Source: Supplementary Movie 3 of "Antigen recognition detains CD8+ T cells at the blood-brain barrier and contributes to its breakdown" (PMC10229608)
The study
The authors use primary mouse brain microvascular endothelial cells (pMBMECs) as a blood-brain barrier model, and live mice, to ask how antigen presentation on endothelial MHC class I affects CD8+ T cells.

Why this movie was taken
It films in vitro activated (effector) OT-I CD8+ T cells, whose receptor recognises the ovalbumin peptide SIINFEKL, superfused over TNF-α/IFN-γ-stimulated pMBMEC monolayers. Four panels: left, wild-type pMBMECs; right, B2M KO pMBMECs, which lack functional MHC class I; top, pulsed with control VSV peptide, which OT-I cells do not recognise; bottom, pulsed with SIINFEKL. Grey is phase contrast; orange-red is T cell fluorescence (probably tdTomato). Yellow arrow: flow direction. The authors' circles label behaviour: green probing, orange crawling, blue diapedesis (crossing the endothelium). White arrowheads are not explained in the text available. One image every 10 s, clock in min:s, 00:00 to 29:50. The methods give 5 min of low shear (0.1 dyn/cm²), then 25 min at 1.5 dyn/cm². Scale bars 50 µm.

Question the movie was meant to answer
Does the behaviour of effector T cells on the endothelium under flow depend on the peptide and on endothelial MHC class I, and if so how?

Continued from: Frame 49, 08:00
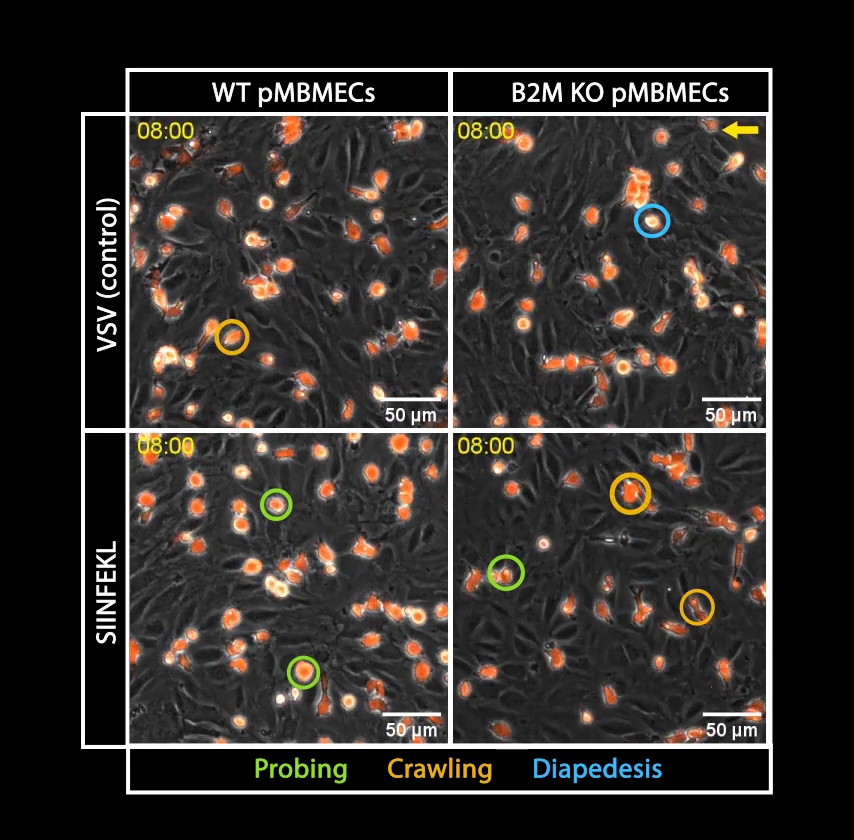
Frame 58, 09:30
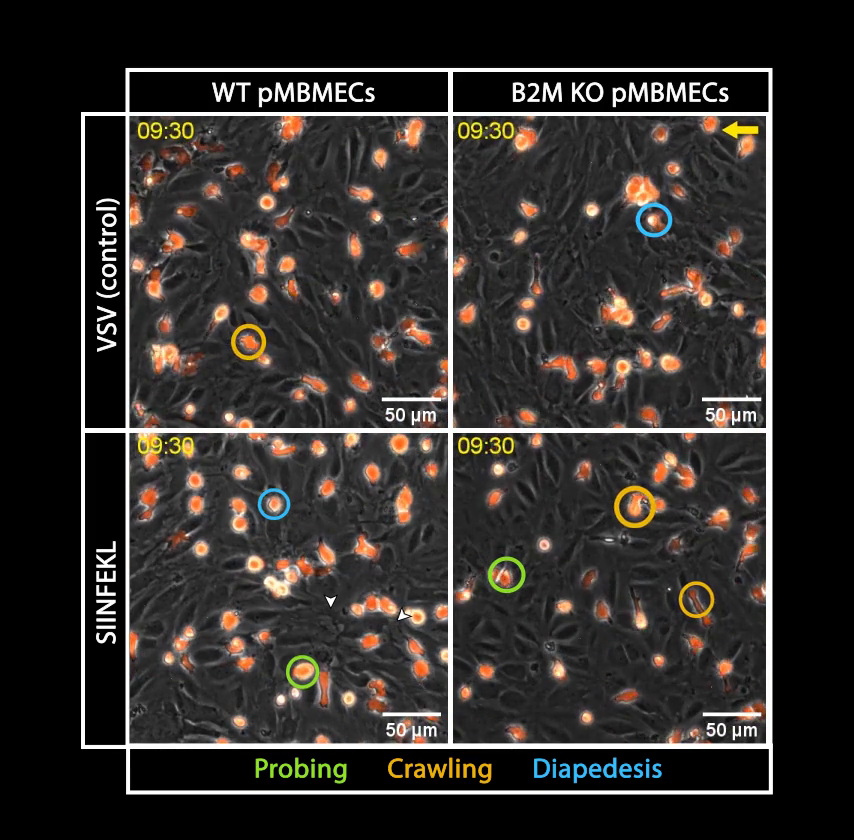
T cells arrested on antigen-presenting endothelium can also start to cross. At 09:30 the upper WT/SIINFEKL prober is relabelled as diapedesis within a couple of micrometres of its long-held site. Its immobility, which I counted toward a T cell receptor stop signal, may therefore partly have been preparation for crossing. Holding T cells in place need not block exit. Yet this example looks exceptional there: about 8 of 57 WT/VSV cells are now dim and rimless, as if beneath the endothelium, against about 1 of 63 on WT/SIINFEKL. Antigen may therefore limit crossing as well as search, although the B2M KO monolayers also have only 2–3 such cells so far, and dimness is indirect evidence.

On B2M KO/VSV, the crossing cell now has a smaller bright part beside a darker lobe, consistent with its body gradually passing beneath the endothelium. Two minutes after relabelling, it is not yet fully through.

Cells without recognition keep searching: the WT/VSV crawler gains about 14 µm upstream while reshaping, and the B2M KO/SIINFEKL crawlers move about 12 and 6 µm, mainly across the flow.

Arrowheads appear only on WT/SIINFEKL, possibly marking endothelial injury, but I see no clear monolayer damage yet.

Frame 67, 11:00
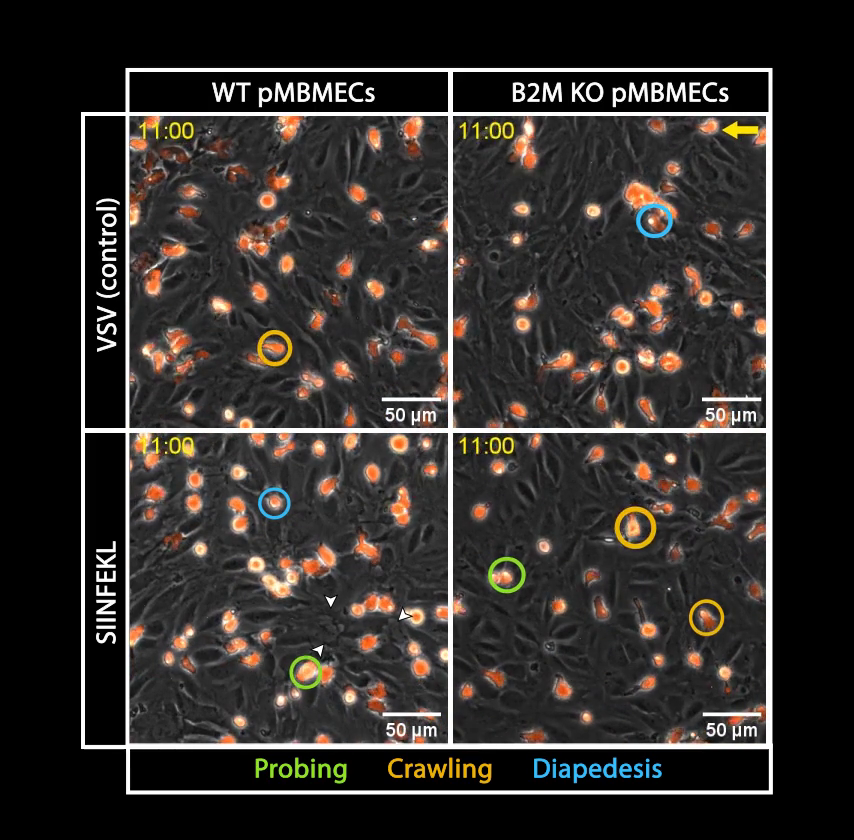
T cells on antigen-presenting endothelium remain anchored while the others keep searching. About a quarter to two fifths of the cells without recognition move over 5 µm per minute, against about 3% on WT/SIINFEKL. The marked examples are among the fast ones: in 90 s the WT/VSV crawler gains about 23 µm, mainly upstream, and the two B2M KO/SIINFEKL crawlers move about 17–18 µm, mostly across the flow. A B2M KO/VSV cluster also pulls apart as its members migrate out.

The crossing B2M KO/VSV cell shrinks to a small phase-bright remnant beside a darker area, consistent with most of its body having passed beneath the monolayer. The crossing WT/SIINFEKL cell keeps a compact bright body at the same site, so its exit is less advanced.

On WT/SIINFEKL, an elongated T cell contracts into a compact shape beside the nearly fixed prober, and the endothelium touching them changes with it: a smooth round spot darkens and becomes ragged with bright edges. The third arrowhead then appears at this site. This may be the first sign of endothelial injury, perhaps from cytotoxic attack, but the patch is small and death is not shown.

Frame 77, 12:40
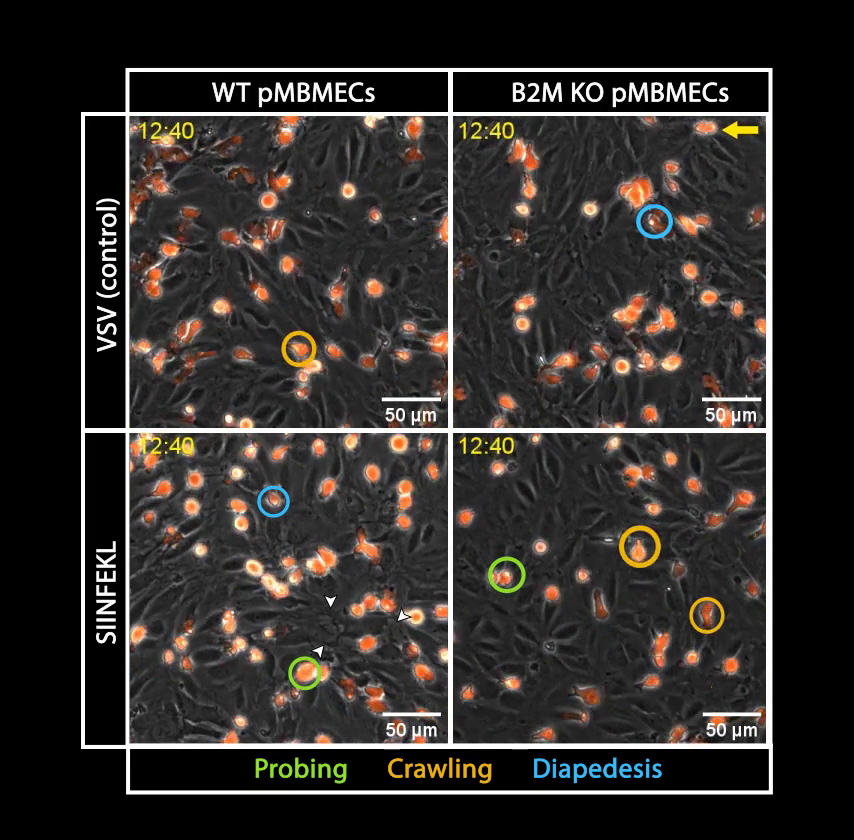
Without antigen recognition, the T cells keep searching, but in bouts. In 100 s the WT/VSV crawler gains about 21 µm upstream. On B2M KO/SIINFEKL, one crawler covers about 17 µm, mostly across the flow, while the other reshapes almost in place after its earlier run. A pause therefore need not be an antigen stop signal; its persistence across most WT/SIINFEKL cells is more telling. There the prober again shifts only a micrometre or two, and most neighbours keep their places.

Spreading is also reversible: a polarised WT/VSV cell draws in and becomes round and bright-rimmed. The similar rounding I noted on WT/SIINFEKL at 08:00 is thus not antigen-specific evidence.

The crossing WT/SIINFEKL cell looks smaller and less phase-bright at its fixed site, consistent with more of its body beneath the endothelium. The crossing B2M KO/VSV cell retains a small bright remnant, so its final stage is slow. Endothelium at the arrowheads shows no clear new damage.

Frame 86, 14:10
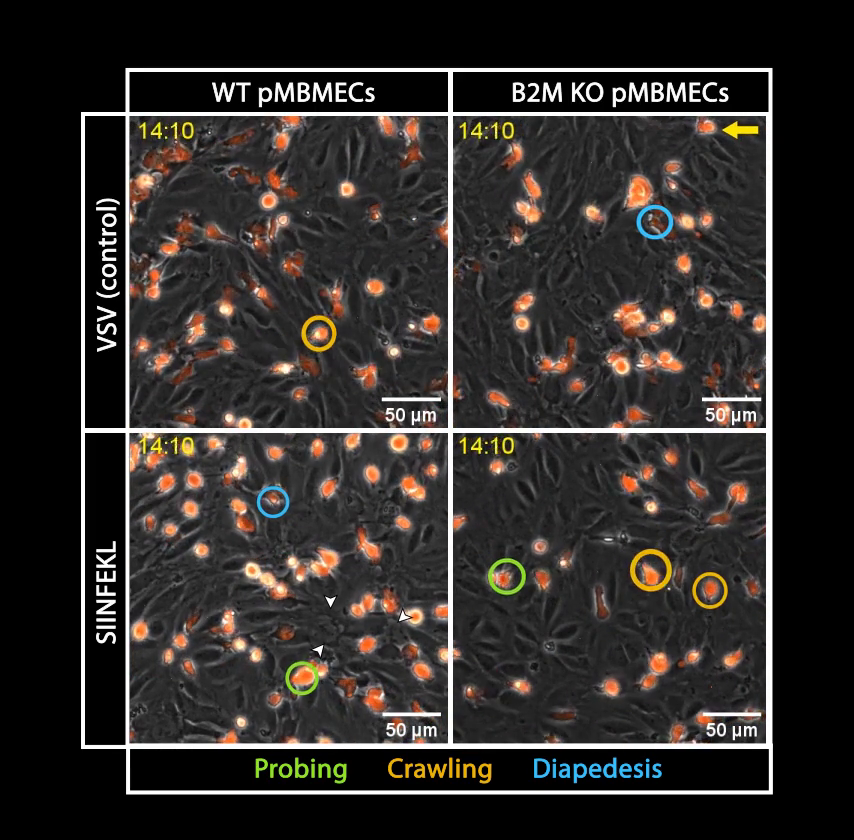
The two marked T cells in diapedesis are nearing completion, with and without endothelial antigen presentation. On B2M KO/VSV, the small phase-bright remnant is largely lost, leaving a dark, thin profile. The WT/SIINFEKL cell also becomes flatter and darker at its fixed site, so crossing continues there despite available antigen. Both darkenings are consistent with the cell bodies passing beneath the endothelium, but phase contrast cannot confirm full exit.

Cells without recognition keep migrating. In 90 s, the WT/VSV crawler gains about 21 µm obliquely upstream. On B2M KO/SIINFEKL, both crawlers move about 21–23 µm, mainly across the flow but in opposite directions; the one that had paused has therefore resumed, and its earlier stop was a reversible bout. Shear alone does not set their paths.

Most WT/SIINFEKL cells stay near their sites, the prober shifting only about 5 µm, which still fits prolonged T cell receptor signalling. Yet round WT/VSV cells and the B2M KO/SIINFEKL prober also stay put. The arrowed endothelium shows no clear new damage.

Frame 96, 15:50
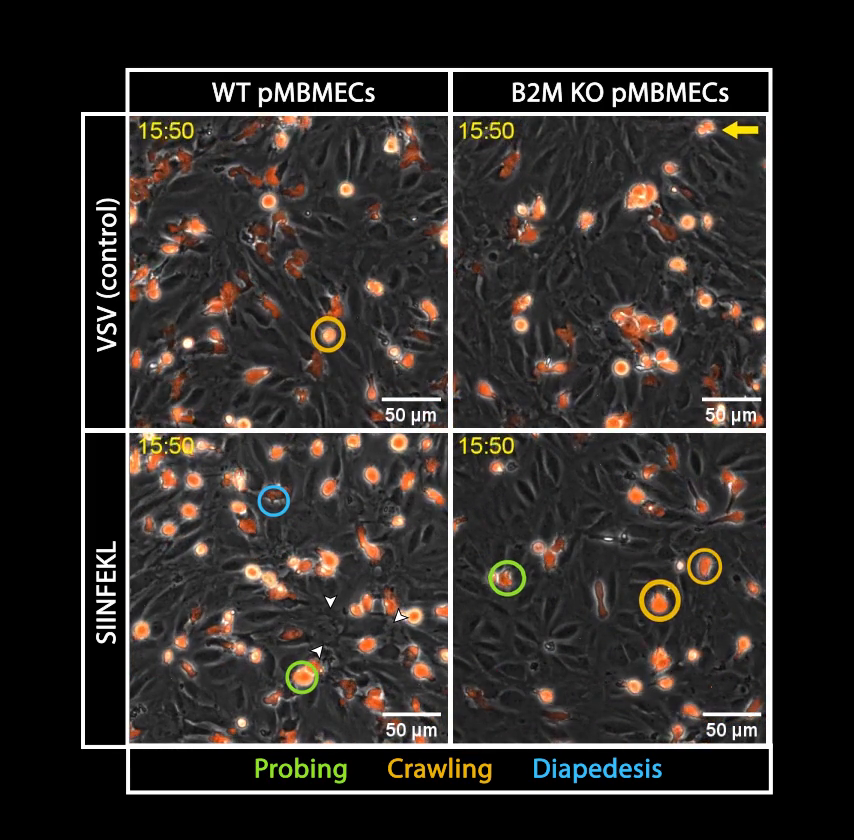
On B2M KO/VSV, one T cell has probably finished crossing. The authors drop its diapedesis label between 14:30 and 14:40, about seven minutes after applying it, and the site now holds only a dim, flattened cell without a phase-bright cap, as expected beneath the endothelium. Completed exit therefore appears possible without functional endothelial MHC class I. The crossing WT/SIINFEKL cell is also flat and dark in place but still labelled.

On B2M KO/SIINFEKL, the two crawlers cover about 25 and 21 µm in 100 s, again in opposite directions across the flow, so they steer themselves rather than drift. The WT/VSV crawler slows to about 8 µm and rounds up.

WT/SIINFEKL cells mostly stay put; the prober moves almost nothing, consistent with sustained T cell receptor signalling. A thin cell on B2M KO/SIINFEKL contracts into a small bright sphere, by retraction or perhaps death, so rounding needs no recognition. The arrowed endothelium shows no clear new damage.

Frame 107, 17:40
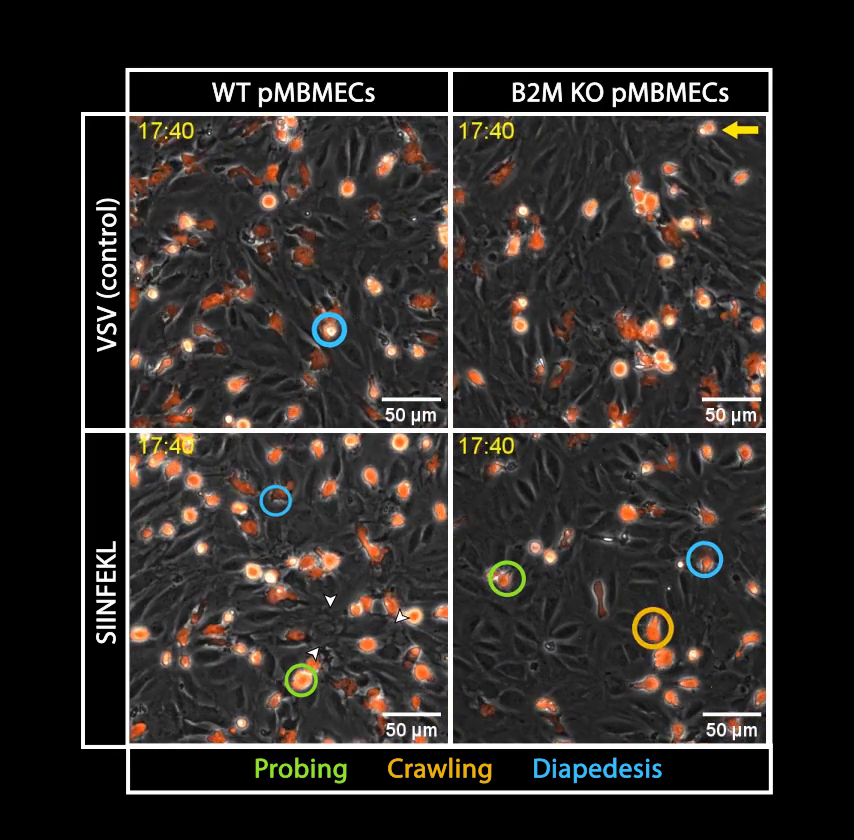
Crawling T cells that do not recognise SIINFEKL on the endothelium are now converting from search to crossing. The WT/VSV crawler, which had slowed and rounded up, stays within about 5 µm of that site and is relabelled as diapedesis at 16:40. By 17:40 only a small phase-bright cap remains over a dimmer, spread body, consistent with part of it lying beneath the monolayer. Its slowdown was therefore probably the start of commitment to an exit site, perhaps a permissive junction.

On B2M KO/SIINFEKL, one crawler similarly slows to about 6 µm and is relabelled by 17:20, then dims and loses its compact outline. The other elongates as it covers about 20 µm, mainly across the flow.

All four conditions now have a labelled crossing, so neither recognition nor functional MHC class I is required. The frequencies appear to differ: roughly 19 of 58 WT/VSV cells, 13 of 47 on B2M KO/VSV and 5 of 31 on B2M KO/SIINFEKL are dim and rimless, as expected beneath the endothelium, against 5 of 71 on WT/SIINFEKL. Antigen thus probably curtails both search and exit. Its prober shifts only about 3 µm, and the ragged endothelium beside it gains a small bright speck, perhaps early blebbing.

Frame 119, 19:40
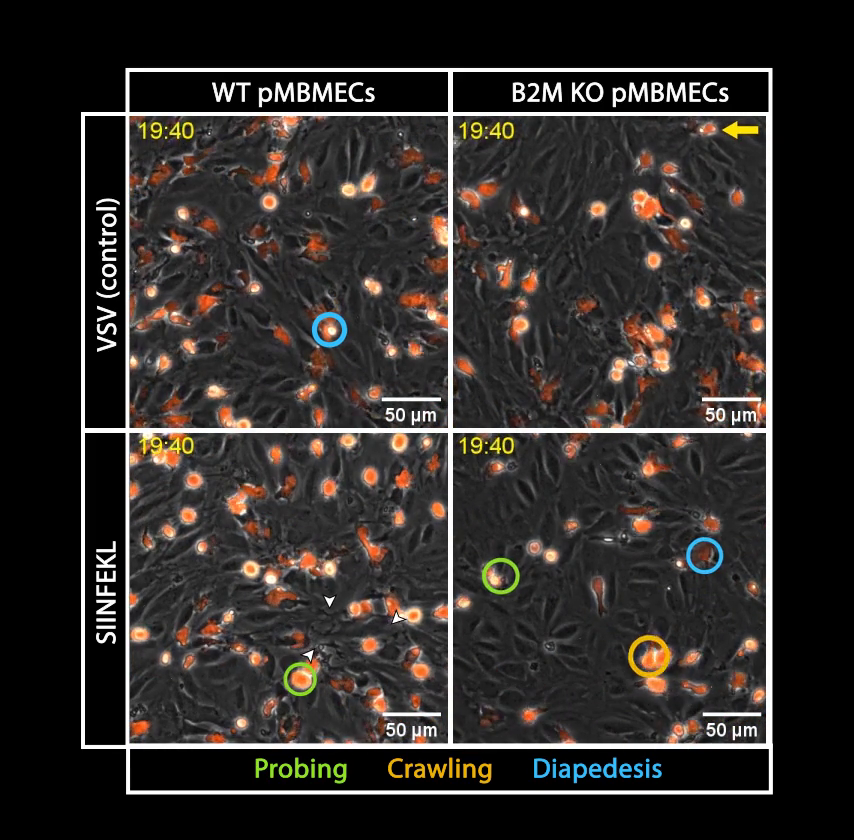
On WT/SIINFEKL, one T cell has probably completed diapedesis. The authors drop its label between 19:00 and 19:20, nearly ten minutes after applying it, versus about seven for the B2M KO/VSV example. Recognisable antigen thus does not prevent exit, though phase contrast cannot prove full passage and two cells cannot show that antigen slows it.

The endothelium between the WT/SIINFEKL arrowheads is now visibly changing. The ragged patch carries a round bright vesicle, a pale smooth area opens beside it, and about a tenth of the T cell-free surface there has changed since 17:40, against at most 3% in the other chambers. This suggests blebbing and the start of retraction, probably from cytotoxic attack, but death is not established. The adjacent prober shifts only a micrometre or two.

Crossing proceeds unevenly. The B2M KO/SIINFEKL cell flattens into a dim profile, whereas the WT/VSV cell keeps a phase-bright cap at an unchanged site, so its remaining body is still above. Search continues without recognition: the B2M KO/SIINFEKL crawler covers about 28 µm across the flow and lodges against a neighbour, and two B2M KO/VSV cells travel about 20–37 µm, one with branched protrusions.

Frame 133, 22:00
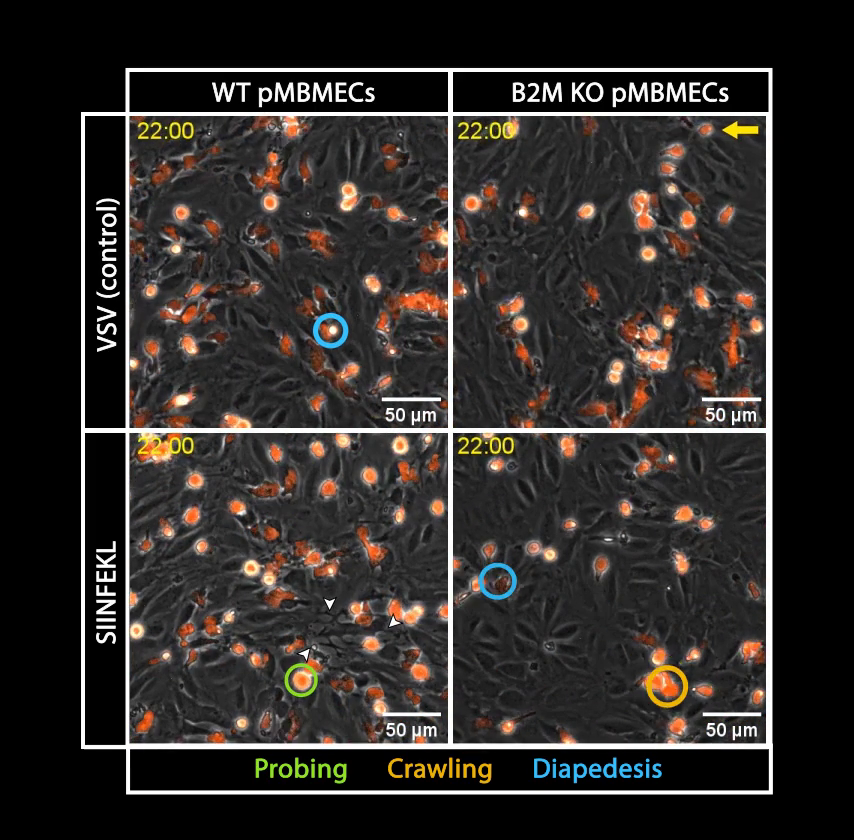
The endothelium presenting SIINFEKL now begins to come apart. Between the WT/SIINFEKL arrowheads, pale, smooth, bright-edged areas open among dark endothelial strands, and vesicles persist beside the stationary prober. About a quarter of the T cell-free surface there has changed since 17:40, against 1–4% in patches elsewhere in the chamber. Endothelial cells are probably shrinking or pulling away, as expected of cytotoxic attack, though no death marker is present. The prober again moves only 1–2 µm and stays round, consistent with a T cell receptor stop signal.

T cells that cannot recognise antigen continue to exit, and long immobility proves compatible with crossing there too. On B2M KO/SIINFEKL, the prober is relabelled as diapedesis between 20:00 and 20:30 within about 5 µm of its long-held site. By 22:00 it is a dim, dark profile, so most of it probably lies beneath the monolayer. Its prolonged stop therefore needed no functional MHC class I.

The earlier crossing cell there loses its label over the same 30 s, about three minutes after relabelling. The WT/VSV cell still keeps its bright cap after more than five minutes, so duration varies without recognition. The B2M KO/SIINFEKL crawler covers about 26 µm, pressed against neighbours.

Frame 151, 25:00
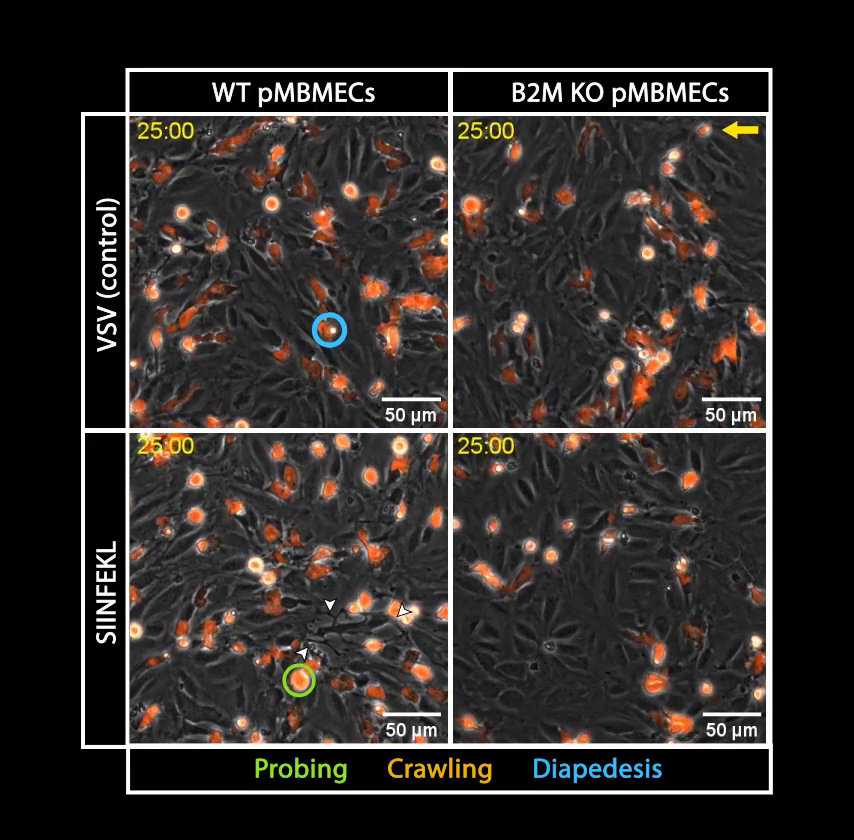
The injury to endothelium presenting SIINFEKL spreads. Between the WT/SIINFEKL arrowheads, the pale gaps have widened around an elongated dark profile about 50 µm long with sharp bright edges, and the changed surface there reaches about 37%, against 10% or less in the other chambers. An endothelial cell is probably shrinking and pulling away from its neighbours. This fits cytotoxic killing by stopped T cells, perhaps through perforin and granzymes, but no death marker confirms it. The nearby prober still shifts only about 2 µm.

T cells without recognition remain versatile. On B2M KO/VSV, one crawls steadily about 40–45 µm, mainly downstream, while a long-round cell pinches into two similar bodies between 23:30 and 24:30, possibly dividing. The second B2M KO/SIINFEKL crossing cell loses its label by 22:30, probably having completed exit. That chamber's crawler leaves its neighbours and loses its label by 23:50 as it meets another cell, without being marked as crossing, so its fate is unknown. The WT/VSV cell still keeps a bright cap after eight minutes, so its crossing is slow.

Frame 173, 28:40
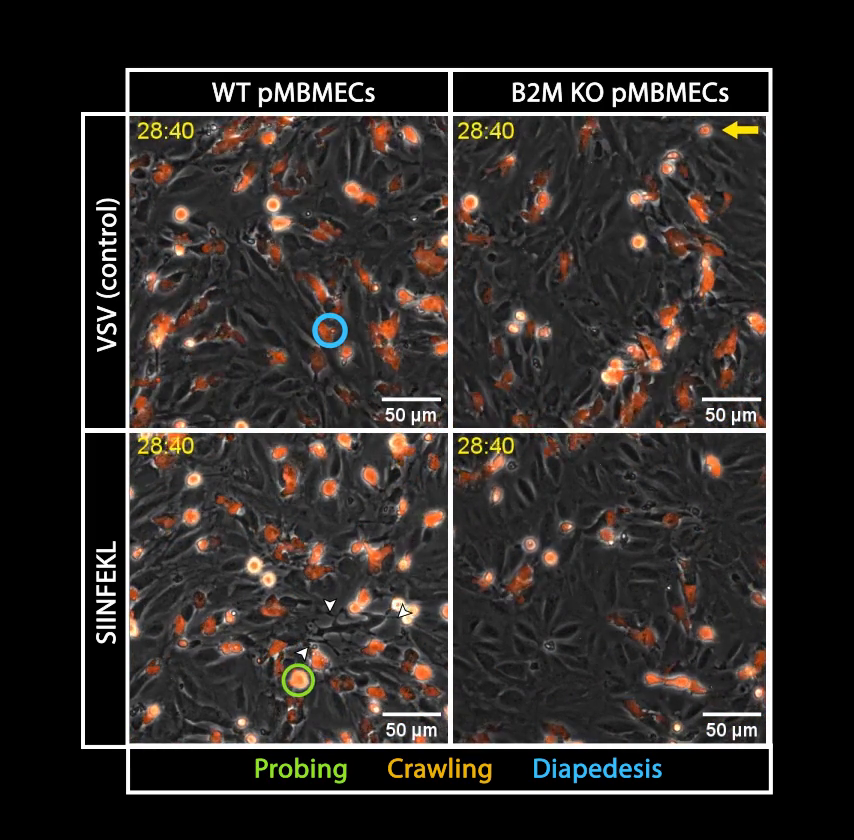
The slow WT/VSV crossing is now close to completion. The T cell's bright cap shrinks progressively and is almost gone by 28:40, leaving a dim, spread body at an unchanged site. Passage has taken at least 12 minutes since relabelling, so the longer WT/SIINFEKL crossing I timed cannot be credited to antigen.

Some T cells without recognition still move freely, although most now stay near their sites, many of them dim. On WT/VSV, one leaves its flattened neighbour and crawls steadily about 35 µm downstream to a round, stationary cell. On B2M KO/SIINFEKL, what looks like one compact body already has a bright seam across it, so it is probably two apposed cells, or one dividing. The two halves slide apart along the flow, still joined by a narrow neck, and a separate dim cell then crawls up against the upstream half, making a chain roughly 50 µm long. These contacts therefore form and loosen without antigen.

The WT/SIINFEKL prober shifts only a micrometre or two. The dark endothelial profile nearby persists and narrows, and its gaps hardly widen further, supporting lasting, antigen-associated injury; T cells gather beside the lower arrowhead. Cytotoxic killing remains likely but unproven, since no death marker is present.

